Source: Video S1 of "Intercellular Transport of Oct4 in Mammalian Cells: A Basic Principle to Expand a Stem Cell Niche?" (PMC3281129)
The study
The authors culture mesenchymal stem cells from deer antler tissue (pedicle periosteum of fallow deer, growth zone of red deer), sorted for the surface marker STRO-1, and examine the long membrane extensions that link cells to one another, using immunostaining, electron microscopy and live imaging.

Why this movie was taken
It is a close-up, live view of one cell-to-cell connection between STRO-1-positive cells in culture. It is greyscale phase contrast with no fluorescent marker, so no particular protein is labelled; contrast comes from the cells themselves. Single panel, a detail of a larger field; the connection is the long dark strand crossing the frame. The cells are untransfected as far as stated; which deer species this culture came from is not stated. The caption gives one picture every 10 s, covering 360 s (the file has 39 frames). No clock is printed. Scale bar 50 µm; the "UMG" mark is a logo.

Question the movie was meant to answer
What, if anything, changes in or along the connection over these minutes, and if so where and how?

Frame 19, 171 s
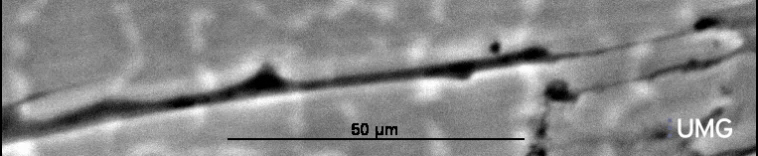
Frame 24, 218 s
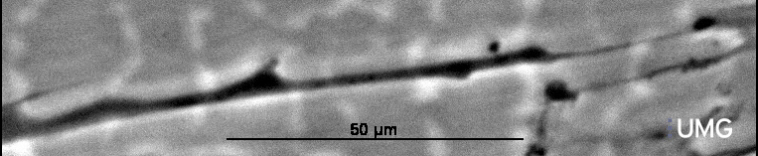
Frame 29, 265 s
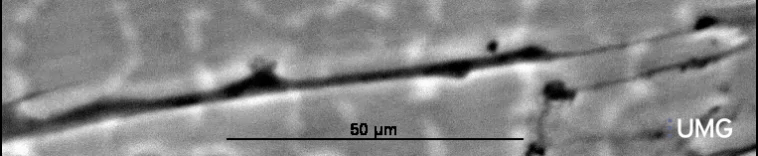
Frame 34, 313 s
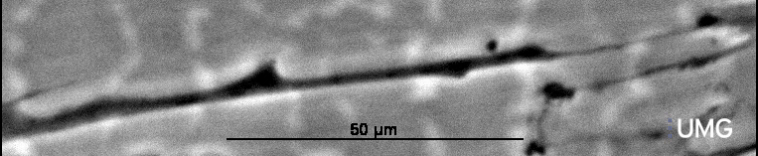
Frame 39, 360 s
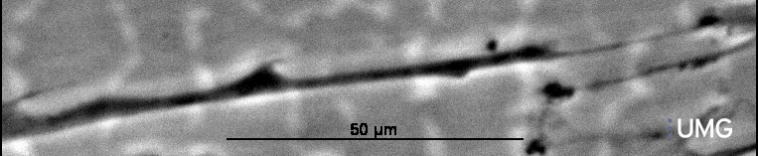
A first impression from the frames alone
Three small granules leave the swelling one after another, all moving away along the thinner side. Seen: one granule emerges from the swelling's base at about 133-142 s, a second follows from 189 s and a third from 284 s. All run the same way at roughly 0.1-0.2 µm/s with pauses, while fixed thickenings keep their places. The large package never reaches the swelling, so it is not their source. Known: these speeds are compatible with motor-driven transport. Inference: the swelling acts as a store or relay that releases cargo at intervals instead of a passive bulge. Continuous passage of low-contrast cargo that only becomes visible beyond the swelling is an alternative.

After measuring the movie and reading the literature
Granules move one way past a bridge swelling
On the one cell bridge filmed, small dark granules travel one way along its thin part, but only one of the three claimed departures from the swelling is clear, one small granule also enters the swelling from behind, and the one-way movement itself is what the paper already shows.

This is one bridge in one recording, and the test that matters, marking cargo and following it through the swelling, cannot be run on it.

Small granules do move along the thin stretch. It has no detections in frames 3-14 and some in all 25 frames from 15 to 39. Injected spots as dark as the main granules are found in the quiet period (121/121 at depth 30, 106/121 at depth 20), though faint ones are missed. All tracks have net movement away from the swelling, with pauses and possibly one short backward step.

Of the three claimed departures, one is clear: a granule leaves the downstream foot at frame 15. By frame 20 it is a double spot 5-6 um out, from which leader and follower run one to two frames apart. No spot is detected between the edge and that cluster in frames 19-23, so the 'second release' is better read as a cluster separating. That negative is firm only for dark spots (22/25 injected at depth 30, 10/25 at 20). The fast 'third' granule may come from a spot already 5 um out. Two faint spots leave the foot at about frames 25-29 and 31-37.

The store reading relied on nothing reaching the swelling. The large package indeed stops short, but a smaller spot moves from x 194 to 246 and enters the base, unless it is partly the swelling's moving flank. The body is too dark to see into. Passage through the swelling is my best inference, yet no granule was followed from entry to exit, and the quiet start followed by activity fits a burst at least as well as steady flow. Store or relay stays possible at about 12%.

Speeds depend on the clock. The legend's 10 s gives means of 0.06-0.13 um/s. Fig. 5's panels labelled 0, 120 and 360 s match frames 20, 24 and 32, or 30 s per frame, as Methods state; the 60-s panel fits less well. Speeds would then be about 0.02-0.04 um/s, near the paper's 0.7-2.5 um/min.

The paper already reports one-way cargo movement and marks this lead granule in Fig. 5. Fig. 4 shows actin throughout such connections and microtubules in some, so the motor is undetermined. Dense granules moving in endothelial nanotubes are also published (PMC4476149). Video S2 is the same recording. What remains is a detail of one bridge and an inconsistent movie clock.

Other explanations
1) Swelling as store or relay: 12%. For: quiet first 14 frames then 1 clear and 2 probable exits; no tracked precursor for the first; a near-stationary dark spot at the downstream foot. Against: only 1 of 3 claimed releases is clear; one spot feeds the swelling from behind, removing the argument that nothing supplies it; loss of content cannot be measured in a clipped object.
2) Cargo merely slowed by the swelling's shape, with no regulated release: 18%. For: entering spot about 2 px/frame or less on average, downstream runs up to about 13-20 px/frame. Against: that spot was equally slow before it reached the swelling.
3) Focus, brightness or noise artefact: under 5%. Brightness settles by about f11 and injected dark spots are found before f15; but faint spots have poor sensitivity.
4) Travelling bulges of the strand instead of enclosed cargo: not separable in phase contrast, can overlap with any of these.
5) The upstream 'spot' is the moving left flank of the swelling: possible; it is a resolved local minimum in most frames, but the flank also darkens.

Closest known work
PMC3281129 (source, passages and figures opened): same granule, direction and slowing. Left over: the swelling as apparent origin, leader/follower separation, the entering spot, and the clock mismatch.
PMC4476149 (opened by passages), nearest independent paper: optically dense granules or nodules move along endothelial nanotubes in brightfield; lipid droplets both ways. Same label-free granule traffic; differs in cell type and no swelling analysed in the passages read.
PMC9718525 (opened by passages): labelled dense-core vesicles pause and slow at axonal synapses; reports others' bidirectional capture. Same idea of slowing at dilatations; differs in neurons and label.
PMC6334941 and PMC9806176: titles and openings only. The gondola paper (ref 47) was not found by search.

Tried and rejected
First kymograph traced a wrong line and was discarded, replaced in a check. Automatic matching of Video S2 to the main movie failed; the relation was judged from held-frame counts and appearance. Tracking through the swelling's body failed (clipped; only the lower edge readable). Linking was by hand; identities near x 315 and 360-390 are uncertain. The injection test showed poor sensitivity for faint spots near the foot in f19-23 (10/25 at depth 20), so my claim that the second granule never left the swelling separately was weakened. Eight searches found no nanotube swelling releasing cargo in steps, which does not prove absence.

